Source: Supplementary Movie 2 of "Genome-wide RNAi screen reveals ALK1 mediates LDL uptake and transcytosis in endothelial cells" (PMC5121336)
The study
The authors run a genome-wide RNAi screen for genes involved in LDL uptake by endothelial cells, then test one candidate, the TGF-beta family receptor ALK1 (gene ACVRL1), in LDL binding, uptake and transport across the cell.

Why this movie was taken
It is the ALK1 siRNA condition of a live transcytosis assay; a companion movie shows control siRNA. Confluent primary human coronary artery endothelial cells were imaged 72 h after transfection; in this assay they were also treated with PCSK9 to remove LDL receptor from the surface. Fluorescent DiI-LDL (red) was bound to the apical surface in the cold for 10 min, unbound label was washed off, and cells were warmed to 37 °C for 2 min before filming. TIRF illumination (561 nm, 150x objective) reaches only about the lowest 110 nm of the cell, near the basal membrane. Single panel, 150 frames at 6.67 per second, about 22 s. Scale bar 3 µm.

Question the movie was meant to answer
How much DiI-LDL appears near the basal membrane in ALK1 siRNA cells, and how does it behave there over time?

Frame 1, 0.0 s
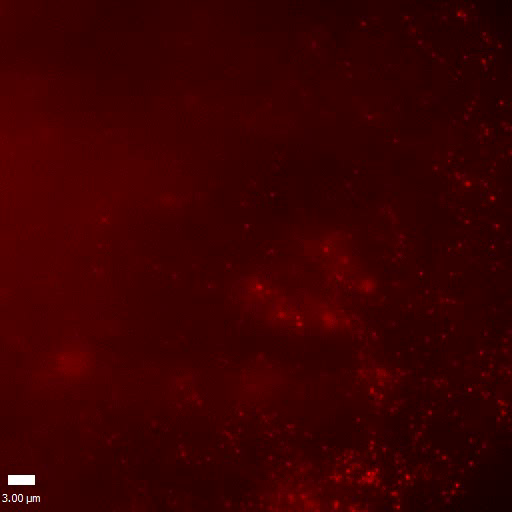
Coronary endothelial cells form the barrier between blood and artery wall, and they handle LDL by two main routes. The LDL receptor takes particles through clathrin-coated pits to endosomes and lysosomes for breakdown. Transcytosis instead carries LDL in vesicles, often linked to caveolae in other work, from the apical to the basal membrane for release beneath the cell. Here PCSK9 has depleted surface LDL receptor and siRNA targets ALK1, so the test is how much LDL still reaches the base when a candidate transcytosis receptor is reduced.

After about two minutes of warming, DiI-LDL is already present near the basal membrane: many small, separate puncta, probably single vesicles or small clusters, lie within TIRF reach. Knockdown therefore has not abolished the basal signal, though residual receptor, other receptors such as SR-BI, or LDL that leaked between cells and stuck to the substrate could each contribute. The puncta crowd into some regions and are sparse elsewhere, perhaps reflecting where the cell lies close to the glass, although illumination is also uneven. Broader, blurred patches are probably LDL-filled endosomes or clusters slightly deeper in the cell. One frame cannot show whether puncta are moving, docked or fusing, and judging any reduction needs the control movie.

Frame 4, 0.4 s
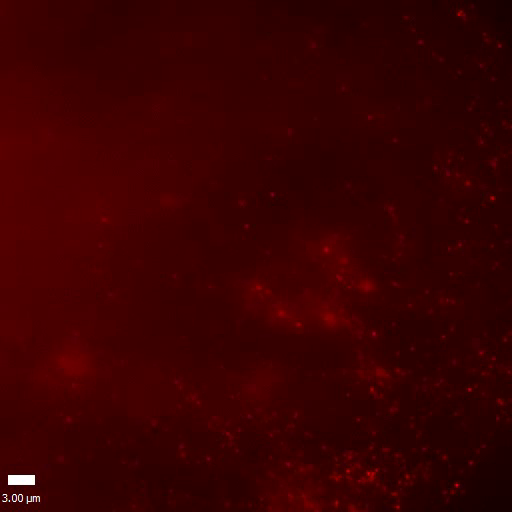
The LDL carriers near the basal membrane now separate into a steady and a transient population. Many puncta, both in the crowded regions and among the scattered ones, hold their positions over 0.4 s. They are probably vesicles tethered or docked at the membrane or caught in the cortical actin, though LDL already stuck to the substrate would look the same. Even so, the typical punctum dims by about a third where it sits. Bleaching that begins with illumination fits this well, and gradual retreat or loss of LDL could add to it.

Other puncta come and go faster. One isolated spot and one member of a close pair beside the central blurred patches vanish between 0.1 and 0.4 s, while a few faint spots appear elsewhere. A vesicle needs to shift only about 100 nm upward to dim in TIRF, so axial jiggling could explain this as well as exocytosis. No spreading flash marks a fusion, but DiI sits in the LDL particle, so release need not produce one.

The blurred patches stay put, consistent with larger, slower endosomes or clusters, although several of the central ones also dim.

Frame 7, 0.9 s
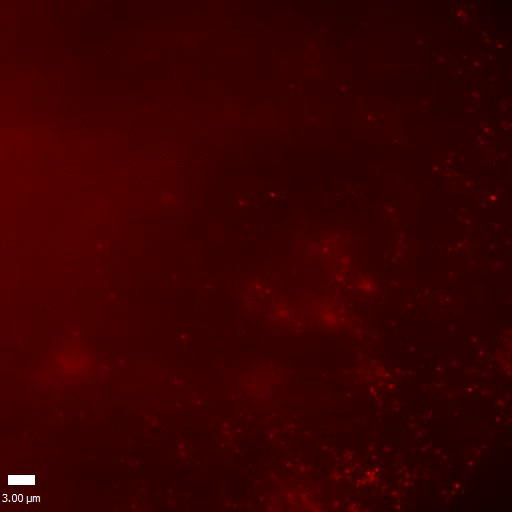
LDL carriers keep exchanging with the zone near the basal membrane while a tethered or stuck set stays put. A bright punctum below the central blurred patches loses about two thirds of its signal one frame after 0.4 s and is only a trace afterwards, whereas an isolated spot in the sparse region arrives by 0.7 s and is still there at 0.9 s. Another punctum lights up beside the elongated cluster only at 0.9 s. With arrivals as well as losses, bleaching cannot be the whole explanation. A small vesicle diffusing freely in cytoplasm could plausibly move 100 nm or more vertically in 0.15 s, so thermal motion is enough to explain these jumps without motors. The sudden losses could be either release or retreat.

Meanwhile the carriers that stay put go on dimming, to roughly half their starting signal, and some of the central patches dim with them. Such a shared, smooth fade suggests bleaching of resident LDL underneath the turnover.

A hazy patch appears at the edge of the field at 0.9 s, possibly a larger endosome approaching, but one frame cannot establish that.

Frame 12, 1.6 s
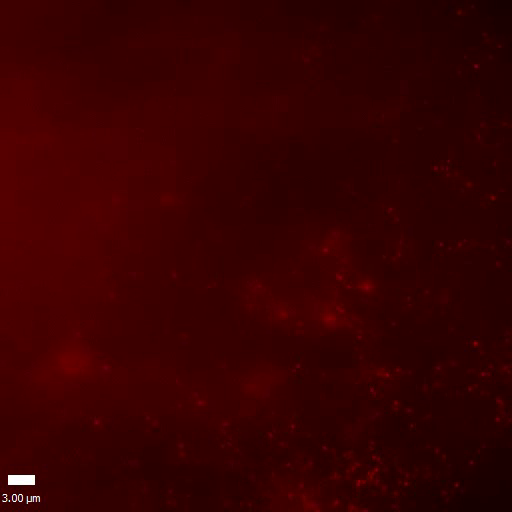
LDL carriers keep trading places near the basal membrane, and this interval shows a range of speeds. Of two isolated puncta above the central patches, the brighter peaks at 0.9 s, halves at 1.0 s and is gone by 1.3 s, while the other fades alongside it. A fade over several frames fits gradual retreat or slow dispersal better than a single-step loss. In the crowded region, one carrier brightens in place from about 1.2 s and persists, while another strengthens by 1.3 s and stays. These are probably vesicles settling into the TIRF zone and being captured by tethers or cortical actin, though neither is seen to release LDL.

Losses outnumber arrivals by more than two to one, and about a third of the detectable puncta drop out in these 0.7 s. Most fade where they sit, so bleaching of resident LDL probably accounts for much of the decline, with release and retreat as possible additions. The larger patches change little over this interval, so a general focus shift is unlikely. The hazy patch at the field edge weakens rather than sharpening, so my suggestion of an approaching endosome is not supported.

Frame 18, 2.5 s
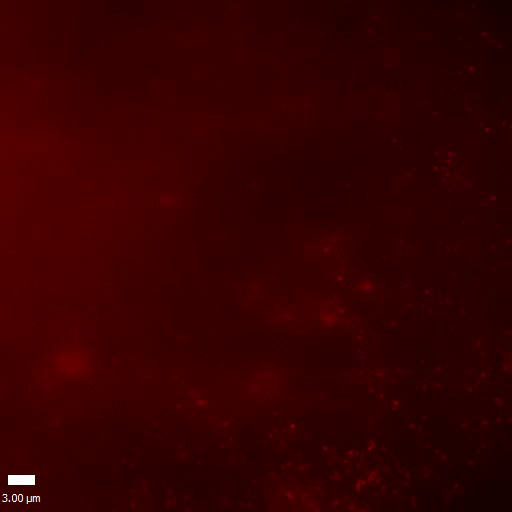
LDL carriers can sit near the basal membrane for most of a second and then leave abruptly. The brightest isolated punctum beyond the elongated cluster holds its place and nearly all its signal from 1.6 to 2.4 s, then loses four fifths of it in the single frame to 2.5 s. A stationary carrier that disappears this fast is what this assay usually scores as exocytosis at the basal membrane (PMC12510203). A tether letting go, followed by retreat, would look the same, and no lateral track or spreading signal separates the two. Bleaching of a many-dye particle should look more gradual.

The elongated cluster fades more slowly, while the punctum just below it stays, so neighbouring carriers are held independently. In the crowded region, another carrier brightens at 2.4 s and remains, showing that delivery continues.

Scattered puncta are fewer, and all the members of the central blurred group have dimmed, while the patch below it and the large one farther away have not. The two outlying patches may therefore differ from the LDL-rich central group, for example by lying deeper and receiving less light. Bleaching probably contributes to the net loss.

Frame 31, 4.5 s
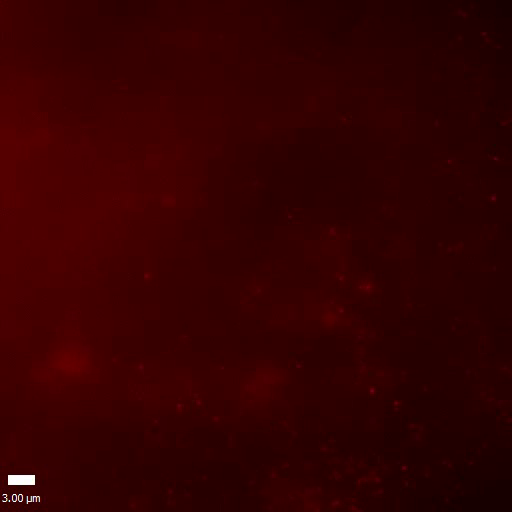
LDL carriers in the crowded regions are thinning out, while single carriers keep reaching the sparser part of the base. The crowded puncta and the tight cluster farther out fade over the two seconds, and the central blurred group fades too, several of its members losing a third to two thirds of their signal. Only the two outlying broad patches and several sharp puncta hold, so a whole-field focus change is unlikely. Bleaching of resident LDL would thin puncta and central group together, while release or retreat may remove some puncta as well.

One isolated punctum appears in a previously empty area by 2.8 s and remains at 4.5 s, probably a vesicle that was captured on arrival. It could also be an LDL particle stuck to the membrane or glass.

At least two sites, one near the central patches, light up at 2.8 s, go dark, then brighten again in the same place about a second later. A tethered vesicle bobbing in and out of TIRF range would do this, so some of the losses I noted earlier need not mean release, although a second carrier reusing the site, or compression of faint signal, remains possible.

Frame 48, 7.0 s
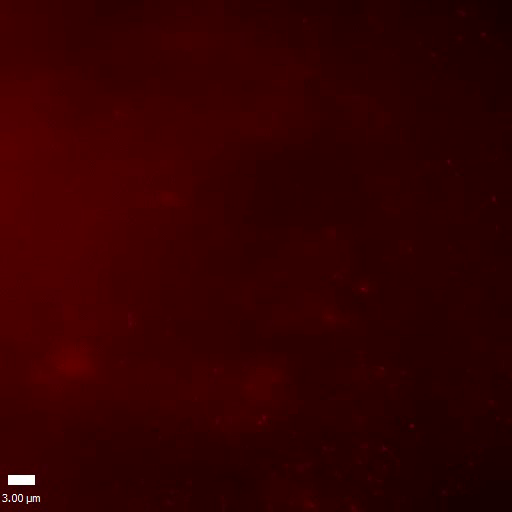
LDL carriers near the basal membrane are held for up to a few seconds and then lost one at a time. In a short row beside the central patches, one punctum keeps its position and much of its brightness until about 6.3 s and is gone at 6.5 s. Its neighbour lasts until 6.6 s and is gone by 7.0 s, while a third, sharp from 5.4 s, remains. Such staggered losses suggest separate tethers failing independently, followed by retreat or LDL release. An isolated carrier, probably the one that arrived by 2.8 s, vanishes after 5.4 s.

Other visits are brief. The two brightest carriers of the interval flare among the patches, one from 5.1 to 5.6 s with its peak at 5.4 s, the other peaking for a single frame at 5.8 s, and neither is captured. A small group in the crowded region forms around 5 s and disperses by 7.0 s, and a close pair is distinct by 7.0 s, so arrivals continue.

Puncta are nevertheless fewer. In other work, transcytosis goes on for over an hour after such a pulse (PMC12510203), so bleaching is likelier than an emptied supply. The central group has largely faded, although one member regains a sharp core. Only the outlying broad patches persist.

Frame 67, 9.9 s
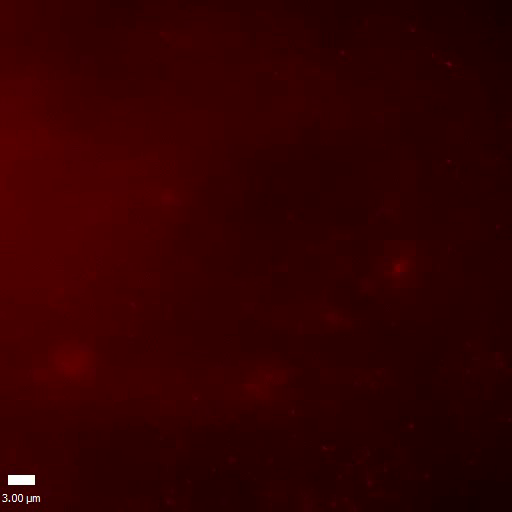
LDL carriers are still turning over near the basal membrane, but a few sites hold LDL far longer than the rest. Two isolated puncta keep their exact positions throughout these 3 s, one dimming late. They could be firmly tethered vesicles or LDL stuck to membrane or glass, and immobility alone cannot show completed transcytosis. By contrast, the close pair changes by 7.9 s and is lost by about 8.4 s, and a punctum beside the broad central patch peaks only at 7.5 s. A carrier among the sparse outer puncta arrives by 7.9 s and remains, so some delivery continues.

The patch that had regained a sharp core loses it by 7.9 s while its haze stays, as if an endosome tilted away or a small carrier left its surface.

At 9.9 s a bright core with a wide halo appears several micrometres from that patch, absent at 9.4 s. It may be a large LDL-filled endosome dropping into range, or LDL spreading after fusion. Whether the halo expands or persists should help separate these.

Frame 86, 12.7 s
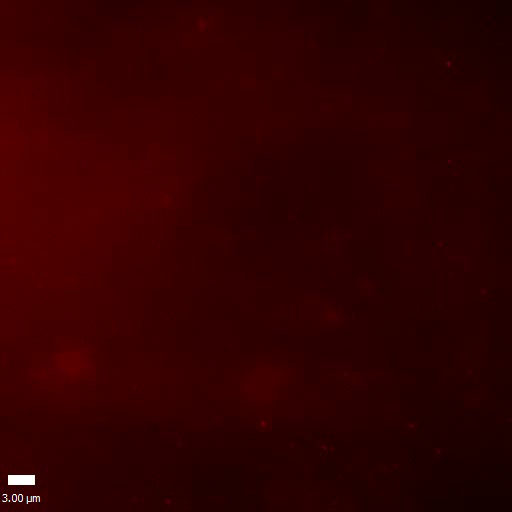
LDL carriers keep visiting the base, but most visits are short. The haloed core halves by 10.0 s and falls about sevenfold by 10.2 s, while its halo fades more slowly, so the signal flattens into a haze about 2 µm in radius that is gone by 10.5 s. LDL dispersing after release of a large carrier would do this, but so would a large endosome or LDL clump lifting out of range and blurring. The haze never grows beyond its first extent, so fusion is not shown. It was not an endosome settling in.

A carrier arrives below the central broad patch by 11.4 s, stays for more than a second and is brighter by 12.7 s. It now lies about half a micrometre away, but the shift comes almost entirely in one step that coincides with a refresh of the compressed image, so creeping along the cortex is not established. A tethered carrier, or a second one taking its place, fits equally well. Another punctum sits beside a smaller patch at 10.8 s and is lost by 11.4 s, perhaps a brief contact with that endosome.

Several long-held sites remain while the crowded region thins further. New arrivals after 11 s show that delivery has slowed at most, not stopped.

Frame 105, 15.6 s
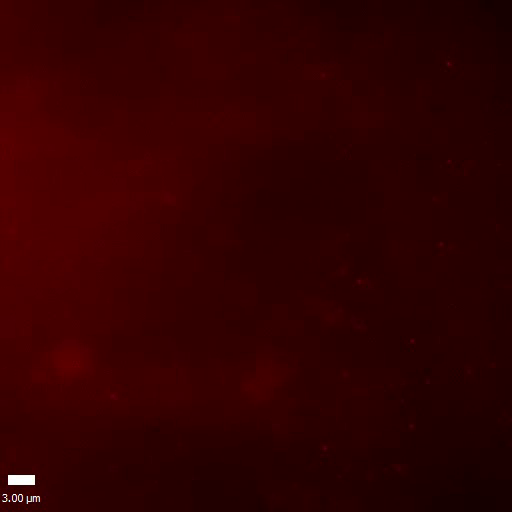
LDL carriers are still reaching the basal membrane, and over this interval arrivals roughly balance losses, so the earlier decline seems to have slowed, although three seconds is too short to establish a steady state. The carrier below the central broad patch keeps its position, dims through 13.6 s and is gone by 14.1 s. A loosely held vesicle slowly drawing away would do this, but so would LDL dispersing after release, or bleaching.

New visits differ in length. One carrier, faint at first, is established in the outer region by 14.7 s and holds its place to 15.6 s, probably caught by a tether. Two isolated puncta are seen only around 14.1 s, and another, bright at 15.1 s, is already fading in place at 15.6 s. Brief contacts without capture explain these most simply, though none shows whether LDL was delivered.

Several long-held sites keep their positions, so firm tethering or stuck LDL remains equally possible there. One outer carrier, present since about 7.9 s, has not dimmed at all, so bleaching is not rapid everywhere. The broad patches persist, consistent with endosomes lying slightly deeper.

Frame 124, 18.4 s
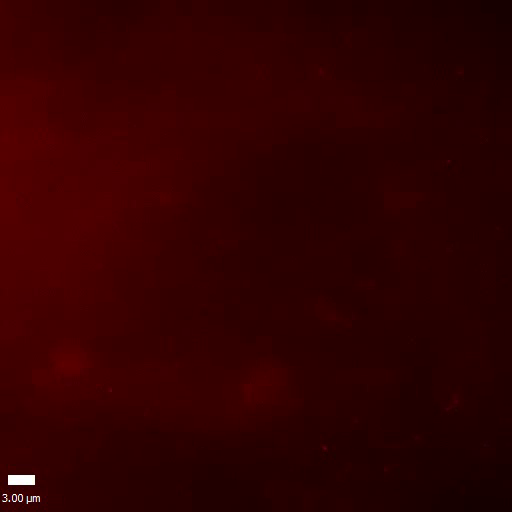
LDL near the basal membrane is running down again: losses outnumber arrivals, so the balance I suggested for the last interval did not last. The departures differ in pace. The bright outer carrier that arrived at about 7.9 s holds its place and signal for nine seconds, until 16.9 s, and is gone in the next frame. A longer-held one, at its site in the lower part of the base since before 5 s, also disappears within one frame, at 16.8 s. Steady signal followed by sudden loss argues for a tether giving way, then retreat or release, rather than bleaching. Another carrier, near the smaller hazy patch, fades in place over about two seconds, which fits slow retreat, gradual LDL loss or bleaching.

A further long-held punctum falls to about a third of its signal at 16.5 s, then recovers at the same spot within about a second and lasts to 18.4 s. A tethered vesicle bobbing in depth would do this; LDL fixed to the glass should not, unless compression hid it.

Delivery still continues. Single puncta appear briefly at 16.5, 17.1 and 18.0 s in different places, and a small elongated cluster arrives in the outer region by 18.0 s, perhaps a tubular endosome or adjacent vesicles. The two broad patches remain, arguing against a large focus shift.

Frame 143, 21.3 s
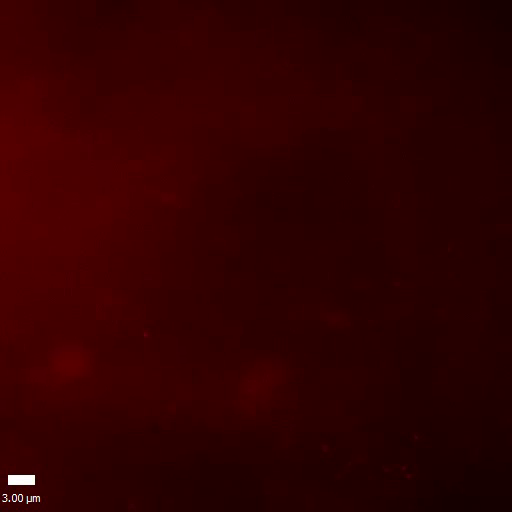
LDL carriers are still probing the basal membrane as filming ends, and most contacts remain short. A bright punctum at 20.4 s, far from the broad patches, is gone by 20.8 s, and another at 20.8 s is gone by 21.3 s. An isolated carrier arrives elsewhere at 21.2 s and stays. The elongated cluster of 18.4 s has left by 18.9 s, so it was only a brief visitor.

A large LDL body enters the zone between the two broad patches for about half a second. It is absent at 19.0 s, appears as a bright haloed spot at 19.2 s about 7.5 µm from the central broad patch, looks elongated at 19.3 s, shrinks to a compact punctum by 19.5 s and is gone by 19.8 s. Both broad patches stay in place, so it did not come from either. A separate endosome or LDL clump dipping into range fits; release of its LDL is possible but no spreading is seen.

In the outer region, one carrier arrives by 19.8 s and holds its site, with neighbours forming a small group by 21.3 s, perhaps a local tethering patch. ALK1 siRNA cells retain sparse basal LDL with continuing turnover. Completed release is not shown, and any reduction needs the control.

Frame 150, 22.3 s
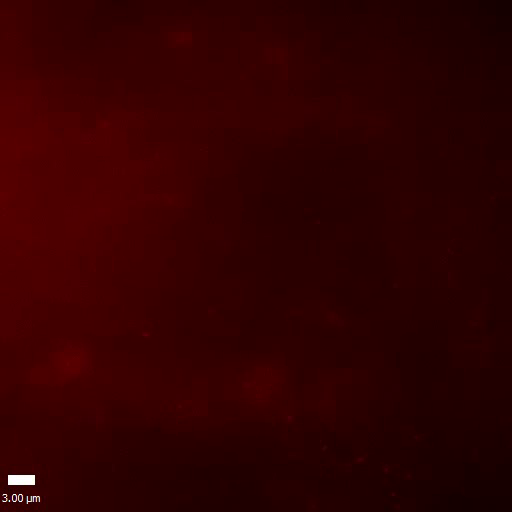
LDL carriers go on exchanging at the basal membrane through the last second, with most of the longer contacts in the outer region. There, one carrier arrives by 21.9 s and holds its place to 22.3 s, and one member of the small group keeps its site while the adjacent puncta fade. This gives modest support to a local patch of tethering, though the cell may simply lie closer to the glass there.

Elsewhere, contacts are mostly brief: single puncta show at 21.4 and 21.6 s in separate places and are gone within a frame or two, as expected of vesicles that reach the membrane without being captured. New spots at 22.3 s cannot be followed. The isolated punctum above the two broad patches, which arrived at 21.2 s, stays fixed to the end. Because the site was empty before, it is more likely a vesicle captured on arrival than LDL stuck there from the start. The patches also persist.

Even at the end, ALK1 siRNA cells have some LDL at their base, but no release is demonstrated, and the size of any reduction depends on the control.

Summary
Coronary endothelial cells can carry LDL across the barrier in vesicles from the apical to the basal membrane. Here LDL receptor was depleted with PCSK9 and ALK1 was targeted by siRNA, and TIRF reports mainly DiI-LDL close to the base. At 0.0 s the base holds roughly 270 detectable puncta, densest in the peripheral regions. More than half are lost by 1.6 s and about 95% by 7.0 s. About ten remain at 15.6 s and five to ten at 22.3 s.

Throughout, carriers arrive, stay from one frame to many seconds, then fade or vanish, which fits vesicles repeatedly reaching the cortex and sometimes being tethered. Of those arriving after 7 s, about half stay under half a second.

Bleaching probably drives much of the early loss. Resident puncta fade mostly in place, losing about a third of their signal in 0.45 s and about 80% by 1.6 s, and control cells show a similar fade from their first frame. It is not the whole story: one outer carrier kept its signal for nine seconds and then disappeared within a frame. Emptying of the supply is less likely, because in other work transcytosis continues for over an hour after a pulse (PMC12510203).

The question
The movie answers partly. Basal DiI-LDL is not abolished in ALK1 siRNA cells: puncta are numerous at 0.0 s, decline steeply by 7.0 s and are few at 15.6 and 22.3 s. Most later contacts are brief, some sites hold LDL for seconds, and new puncta appear to the end. Long directed travel along the base is not evident.

The control movie holds about 1.6 times as many detectable puncta at 0.0 s (about 440) and about three times as many at 7.0 s (50 against 15), with a similar steep decline and continuing turnover. That direction fits less LDL reaching the base without ALK1, and an ALK1-blocking antibody reduced transcytosis in the same cell type (PMC11358031). But it is one field per condition, and cell spread, illumination and dye loading could differ, so these movies alone do not establish the size of the effect.

Release is not proven. Sudden loss of a stationary punctum is the event this assay scores as exocytosis (PMC12510203), and such losses occur at 2.5, 16.8 and 17.1 s, but retreat would look the same.

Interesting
First, basal LDL is uneven: dense in peripheral regions at 0.0 s, with a small group of contacts in the outer region near the end. Vesicle docking may be concentrated there, or the membrane may lie closer to the glass. The pattern is clear, the cause uncertain. TIRF with a membrane dye or interference reflection, plus labelled caveolin-1 and adhesions, would separate these.

Second, some sites go dark or dim and relight in place, at about 2.8 to 4.5 s and again around 16.5 s. A tethered vesicle may bob in depth before fusing or retreating. Confidence is low to moderate, since a second carrier could reuse the site. Dual-angle TIRF of uncompressed data with a pH-sensitive vesicle marker would test it.

Third, the central group of bright patches fades with the puncta, whereas two outlying broad patches keep most of their signal throughout. The central group is probably LDL-filled endosomes. The outlying pair may be deeper LDL stores that receive less light, or simply autofluorescence. Confidence is low. Unlabelled cells, Rab5 and LAMP1 markers, and SR-BI knockdown would help.

